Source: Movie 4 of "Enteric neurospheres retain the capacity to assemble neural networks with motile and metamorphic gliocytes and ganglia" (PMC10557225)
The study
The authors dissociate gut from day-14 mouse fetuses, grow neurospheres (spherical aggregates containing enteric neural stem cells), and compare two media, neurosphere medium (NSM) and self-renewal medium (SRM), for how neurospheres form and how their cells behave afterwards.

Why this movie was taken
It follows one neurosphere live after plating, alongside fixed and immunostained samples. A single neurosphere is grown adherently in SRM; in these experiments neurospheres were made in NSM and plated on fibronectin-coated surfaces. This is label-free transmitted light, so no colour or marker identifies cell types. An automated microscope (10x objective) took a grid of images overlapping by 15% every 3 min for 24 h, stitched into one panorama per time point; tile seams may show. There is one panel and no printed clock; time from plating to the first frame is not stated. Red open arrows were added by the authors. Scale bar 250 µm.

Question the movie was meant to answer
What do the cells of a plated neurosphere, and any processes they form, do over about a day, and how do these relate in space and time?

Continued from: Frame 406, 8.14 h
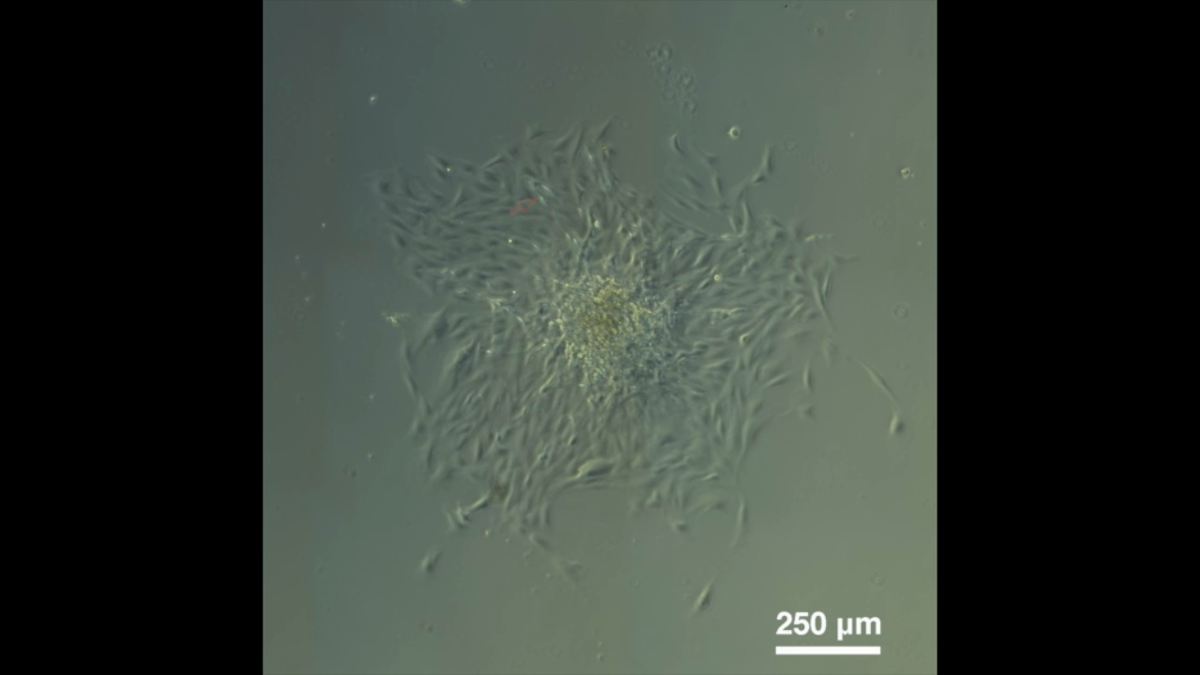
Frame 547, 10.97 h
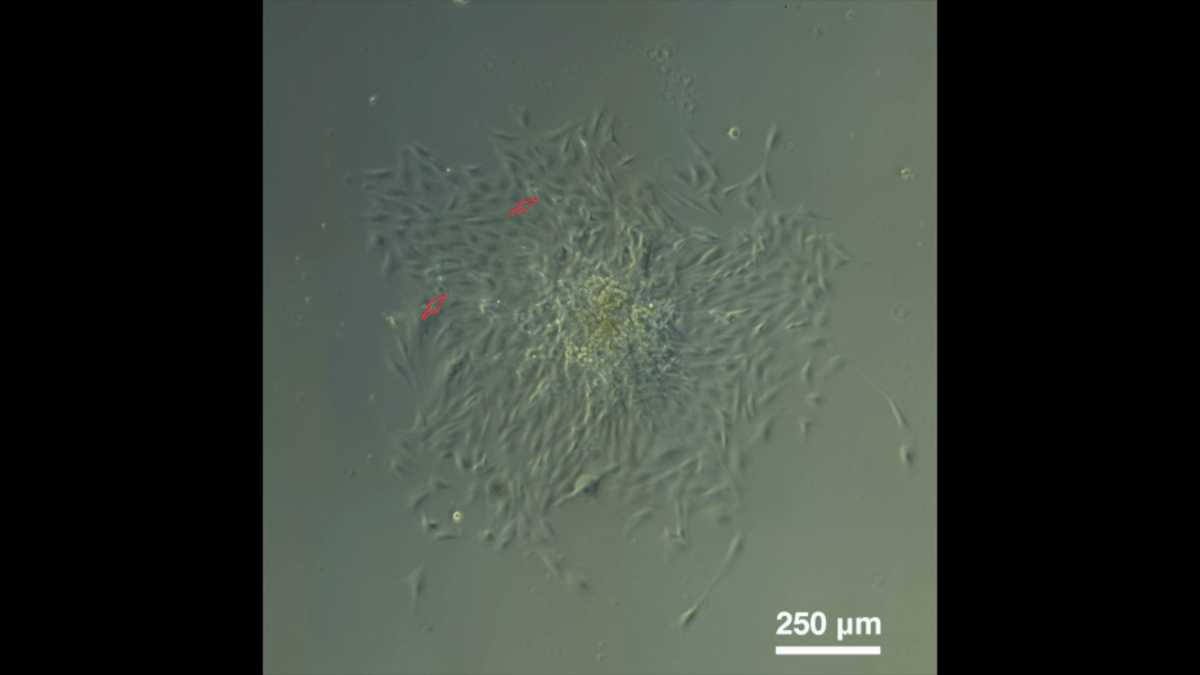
The cells keep spreading outward, often in linked pairs. The lone cell below the sheet moves about 60 µm in 2.8 h, and its follower leaves the rim and comes outward 60-80 µm, the two joined by a clear straight line. The line therefore persisted or re-formed. Matched movement suggests the follower tracks the leader or its process, though which cell owns the line is unresolved. The outermost cell opposite the gap gains nearly 80 µm, and its spindle-shaped follower keeps pace while its rear process stretches back to the rim.

Two cells divide above the core. A small refractile cell near it is a sphere at 8.2-8.5 h and two-lobed by 8.7 h, and a cell at the rim rounds up at 8.8 h and leaves two bodies by 9.3 h.

The other small refractile cells move less. Those beside the upper arrow shift only some 20-30 µm outward, and one is rounded around 9.6-10.5 h. The new arrow marks a similar group on the flat layer above the gap. Short cords show more clearly above the core, perhaps small cells leaving in chains, though focus could contribute. The straight strand beside the gap does not return.

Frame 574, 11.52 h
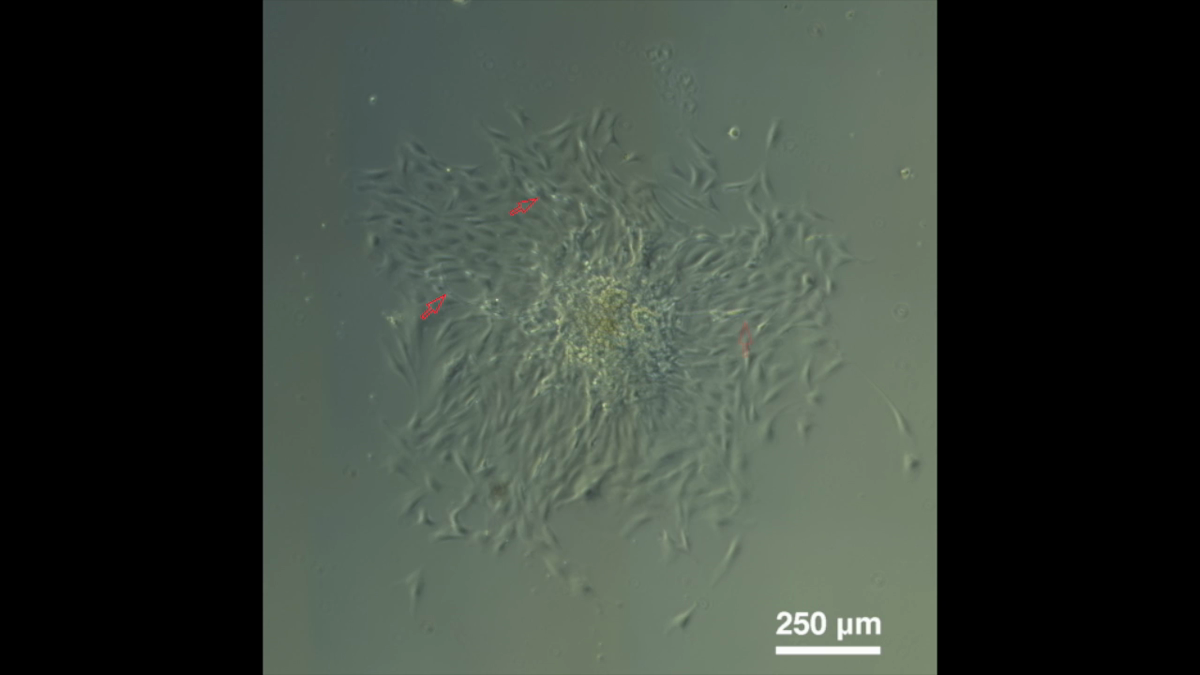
A cell at the lower gap-side rim divides. It is a single refractile sphere at 10.97 h, becomes two-lobed by 11.06 h, and elongates and flattens into slender, joined bodies by 11.5 h, as daughters do when they regain adhesion to fibronectin.

The outermost cell opposite the gap advances about 25 µm in half an hour, faster than its recent average. Its follower stays behind it, and the follower's rear process still reaches the rim but has become very thin and faint, as expected if it is being stretched while both cells move away.

Between the core and a small beaded group of refractile cells on that flank, a thin straight line persists as a new author's arrow fades in at the group's outer end. It had been visible at intervals for hours, so it has endured rather than just appeared; a neurite or bundle joining the group to the core is possible, but growth was not resolved in this half hour.

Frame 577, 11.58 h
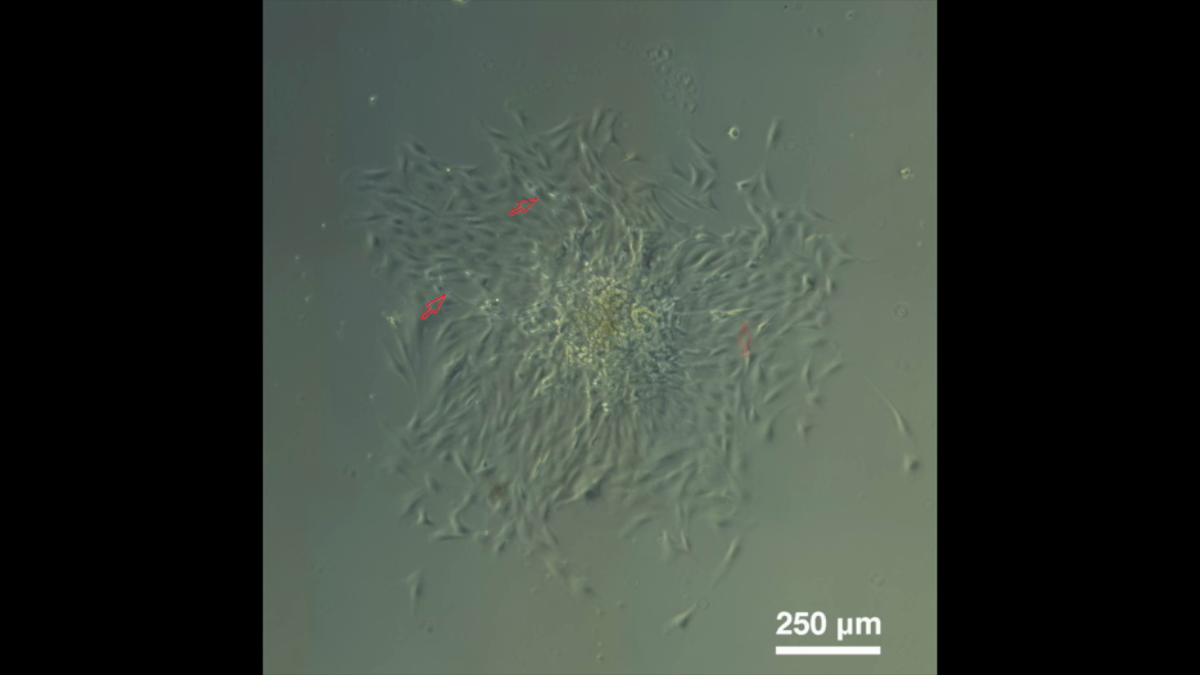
A cell at the rim above the core, on the side away from the gap, abruptly pulls in a process while the rest of the outgrowth holds still. Its slender arm, pointing sideways along the rim, shortens by roughly 30-40 µm within a few minutes and ends in a small, bright, thickened tip; the arm is still extended at 11.54 h and short by 11.56 h. This is far faster than crawling here and fits a stretched process recoiling as its end adhesions release under actomyosin tension. It could be the cell's tail or a failed exploratory protrusion, and nothing marks it as a neurite. The cell's contacts with its neighbours remain, so only one attachment seems to be lost.

Elsewhere, the outermost cell's follower keeps its faint rear process, and the thin line beside the fading-in arrow persists. The daughters at the lower gap-side rim stay flattened, which is consistent with respreading after division.

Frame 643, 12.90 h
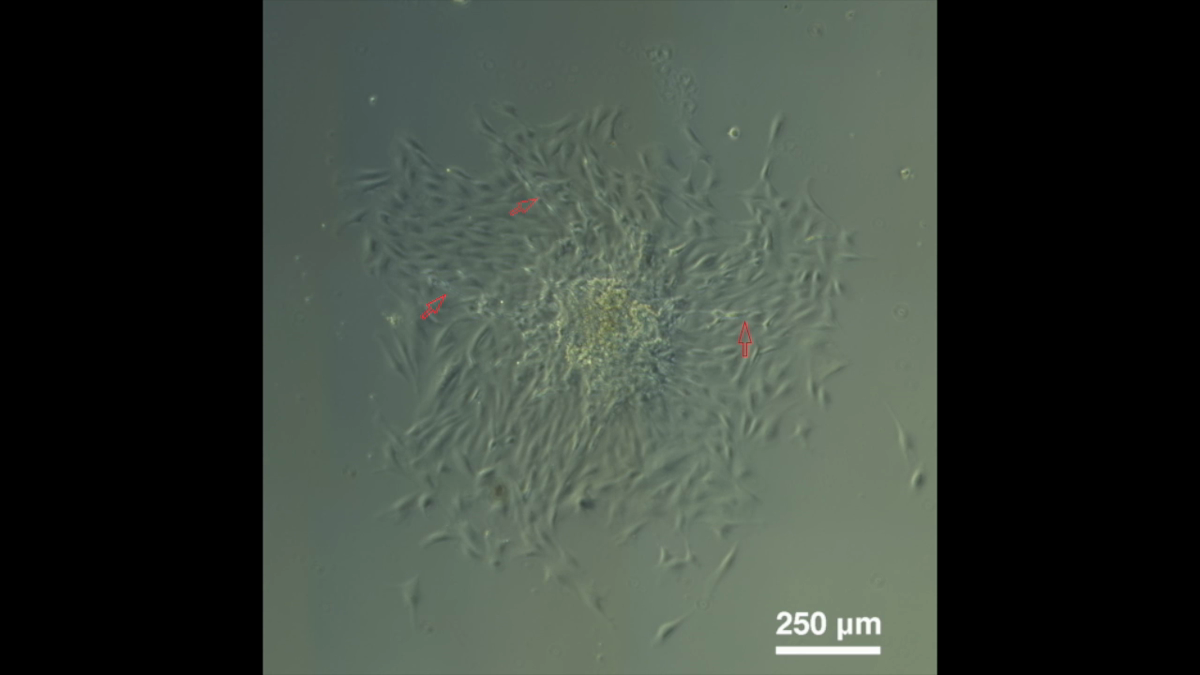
Two rim cells let go of rear contacts and follow leaders outward. Above the core, the cell whose arm recoiled realigns behind the neighbouring leader by 12 h and has crept outward along the link to it. Opposite the gap, the long rear process of the outermost cell's follower detaches from the rim at about 11.9-12.2 h and then shortens, while the outermost cell gains about 40 µm. Below, the leader gains about 45 µm and its follower roughly half that. Losing one attachment thus frees a cell to advance rather than stopping it, at least in these two cases.

In the upper sheet, between the two gap-side arrows, a cell is a refractile sphere at 12.0 h, splits into two lobes at about 12.3 h and is flat by 12.5 h, so division is not confined to the rim.

Beside the arrow opposite the gap, the thin straight line to the core persists and its beaded outer part looks slimmer and longer, consistent with a neurite or small cells stretching along one. Below the core, a long strand fragments and fades from about 12.2 h, probably through lost adhesion, though focus may contribute.

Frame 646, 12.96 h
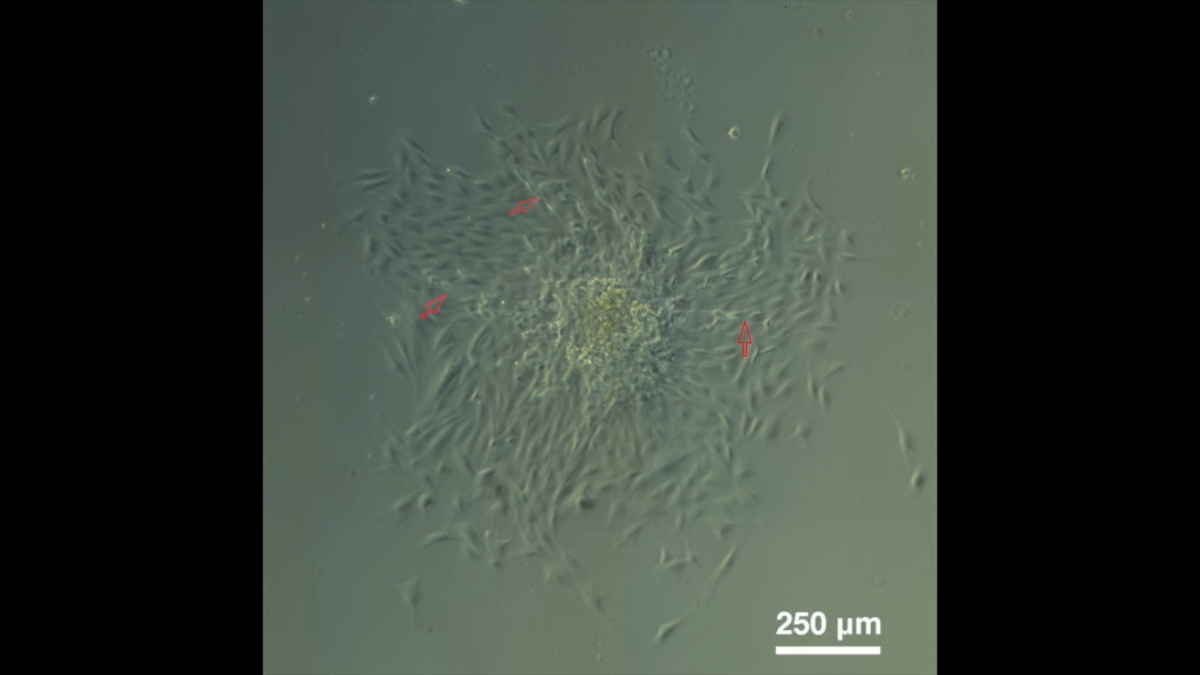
The outgrowth shows no resolvable movement over these four minutes. Its leaders had been averaging about 25-35 µm per hour, so they would be expected to cover only about 2 µm here. The outermost cell opposite the gap and its follower keep their spacing, and the lower leader and its follower hold their positions and shapes, so no rear attachment visibly gives way. Slight brightness shifts in and around the lower gap-side sheet come without any displacement of its cells, so they are not evidence of spreading or rounding.

Beside the arrow opposite the gap, the thin straight line and its beaded bodies stay in place. The line's persistence fits an anchored process or a stretched chain of small cells, but an interval this short cannot show whether it is still growing. In the lower gap-side sheet, two small compact bodies, one with a fine process pointing back toward the core, also stay still. They could be young neurons or other small cells resting on the flat layer.

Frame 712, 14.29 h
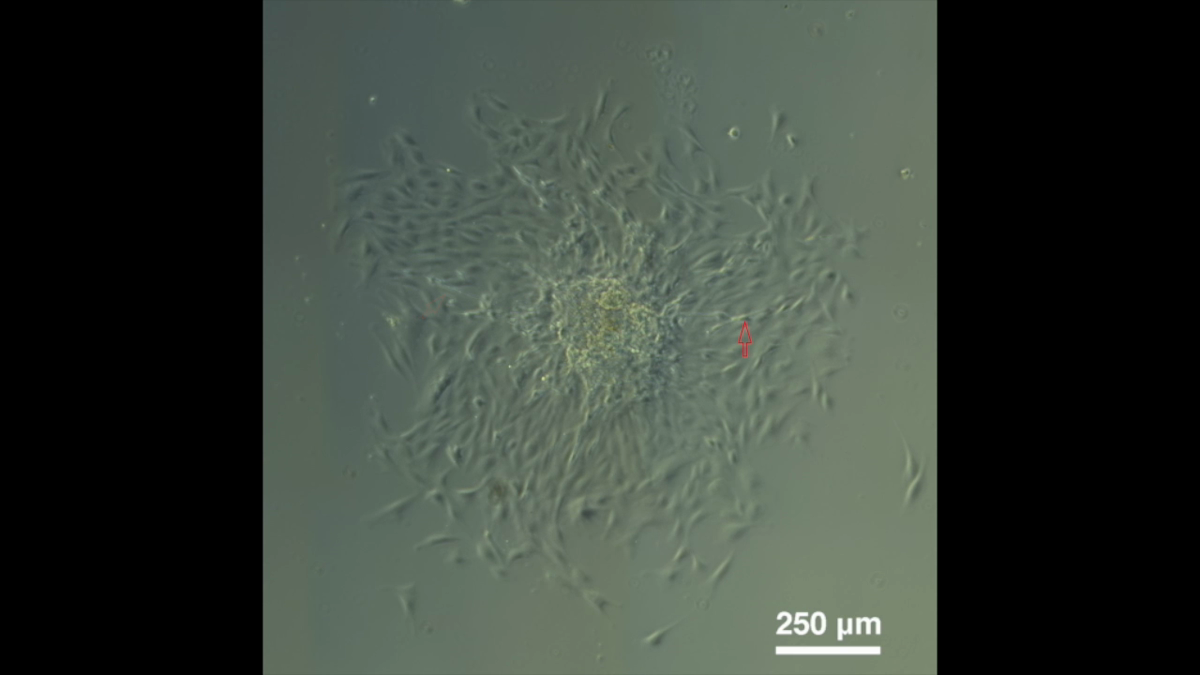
The outgrowth loosens at its margin while small cells near the core extend or link processes. On the flank above the core, the spindle cell that had followed its leader outward rounds up on a thin thread at 13.3 h and breaks free by 13.8 h, leaving two separate cells beyond the rim; an opening spanned by slender cells appears nearby. Opposite the gap, the outermost cell gains only about 15-20 µm and its follower closes up alongside. Below, leader and follower each gain about 30 µm.

Two sheet cells divide. One in the lower gap-side sheet is a sphere at 13.8-14.07 h and two-lobed at 14.2 h. Another, below the core opposite the gap, cleaves at about 14.05 h into two bodies.

Between the core and the gap, small refractile bodies become a branched cluster with a thin line running outward, possibly young neurons extending neurites. In the upper sheet, refractile cells align into a beaded line about 120 µm long, and the strand below the core becomes continuous again. Beside the remaining arrow, the beaded strand realigns with elongated bodies farther out.

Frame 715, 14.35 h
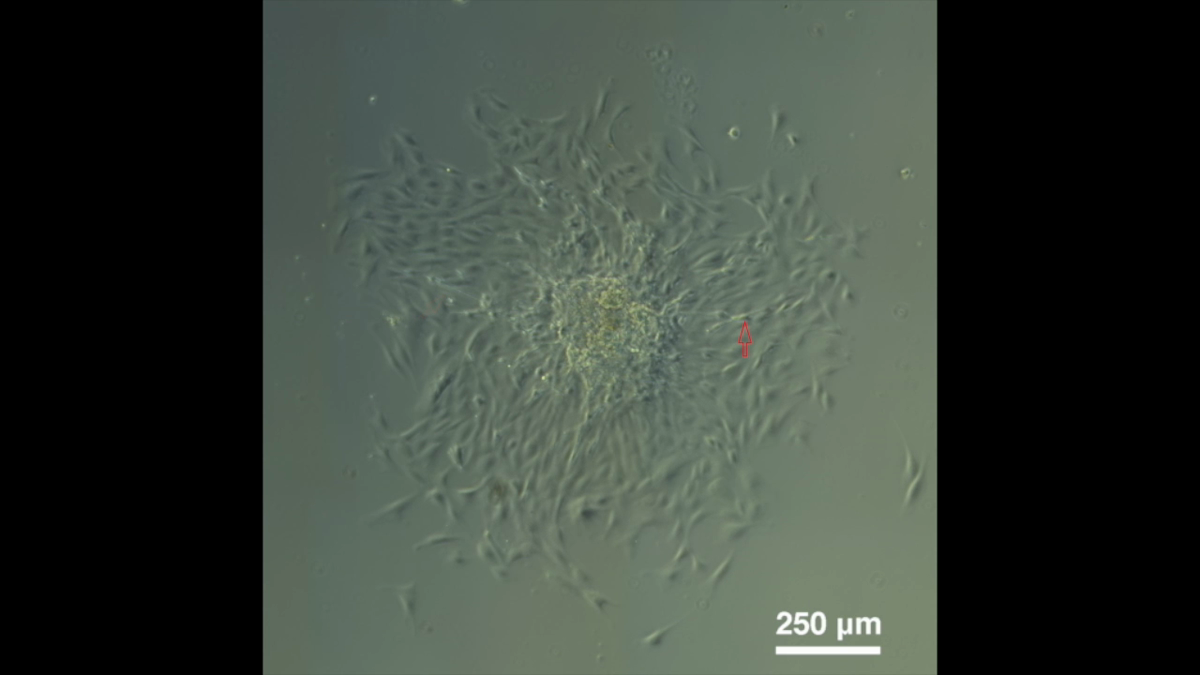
The outgrowth shows no resolvable migration over these four minutes, as expected for leaders that have been covering about 15-30 µm per hour and would move only 1-2 µm here. The outermost pair opposite the gap stays closely apposed, and the lower leader keeps its elongated shape and trailing process, so neither pair contact nor rear adhesion visibly gives way. The spindle cells at the lower gap-side rim also hold their extended arms without the abrupt recoil seen at 11.56 h, which suggests their end adhesions are still carrying any tension.

Between the core and the gap, the branched cluster of small refractile cells keeps its position and main branches. Beside the remaining arrow, the beaded strand stays aligned with the elongated bodies farther out. Both arrangements therefore outlast a single time point, but this interval is too short to tell neurite growth from small cells linked in a chain.

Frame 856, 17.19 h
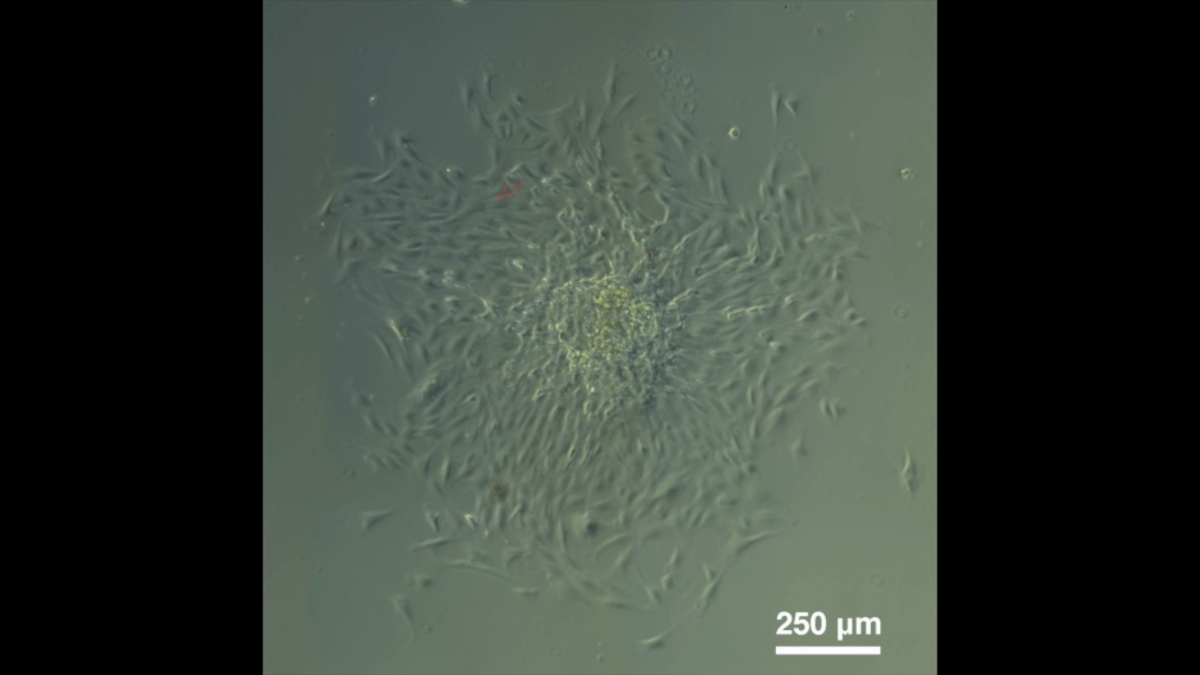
Several leaders stall while cells behind them keep coming, and small cells as well as flat ones divide. The lower leader gains only about 10 µm in 2.9 h, but its follower advances some 55 µm and narrows the distance. Opposite the gap, the outermost pair also stalls and its long process shortens. Above the core, the two separated cells advance about 40-80 µm, one trailing a tail that ends short of the sheet, so they migrate free.

Below the core, a small cell near the outer end of a long strand is a bright sphere at 15.6-15.9 h and two small spheres by 16.0 h, while the strand fades. That fits division of a cell on the strand, whose loosened grip could let it slacken. At the upper gap-side rim, another cell is round from 15.8 to 16.7 h, then flat, as in mitosis.

Beside the faded arrow, the beaded group becomes thicker and has shifted some 30 µm outward, with the thin line still joining it to the core; this favours outward movement on a lasting connection over collapse. Near the gap, a similar line now links the branched cluster to bodies farther out, while the line in the upper sheet straightens, then breaks up by 16.8 h.

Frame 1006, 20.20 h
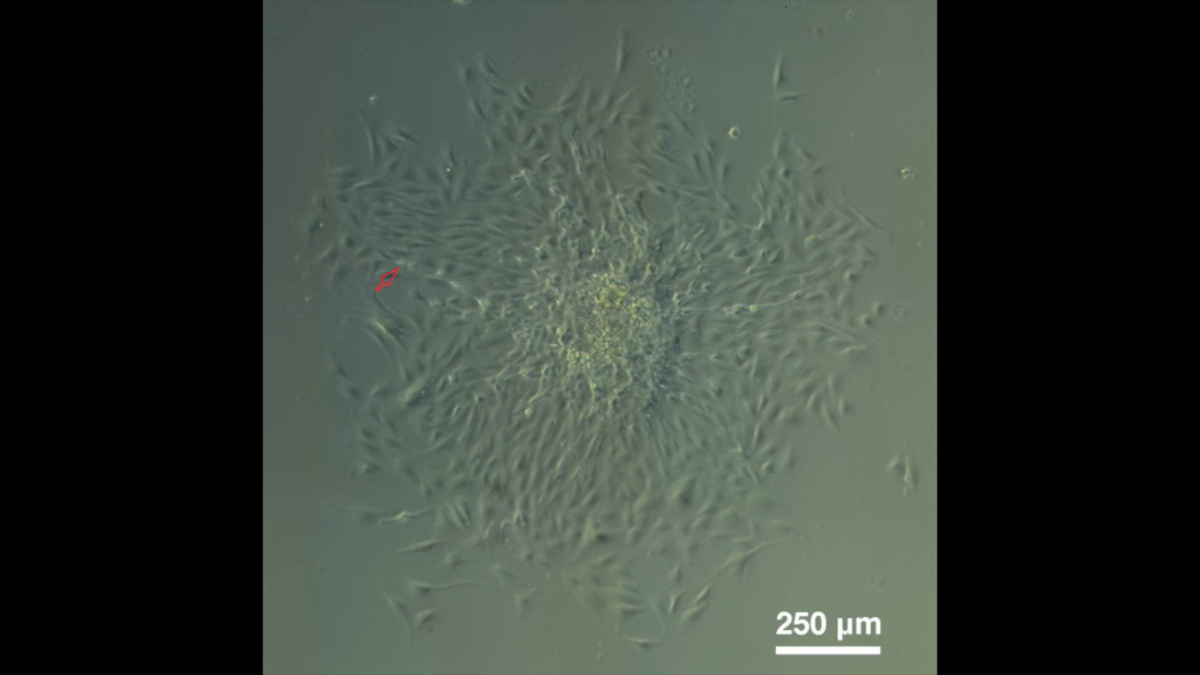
The beaded strand opposite the gap extends over the flat layer. From about 19 h its outer group gives rise to a thin, straight line toward a body nearer the rim, and by 20.2 h core, beads and outer end form one course over 300 µm long. The core-side line had persisted throughout, so the strand has grown or been drawn out at its far end, as a neurite bundle or a chain of small cells led by its outermost member would be. Cords also lengthen from the core's lower gap-side edge, one ending in a small round body.

The other groups hold. Near the gap, the line from the cluster thickens but its outer bodies, at the new arrow, stay about where they were; the cells at the fading upper arrow show no clear net advance either. Extension is therefore intermittent and not shared by all groups.

Two flat cells divide, one in the upper gap-side sheet at about 17.8 h and one in the lower sheet at 18.5 h. Above the core, the first leader gains about 65 µm while its companion swings sideways and back. The outermost pair opposite the gap remains stalled, and the lower leader barely advances; the straight line to its follower gives way to a curved process.

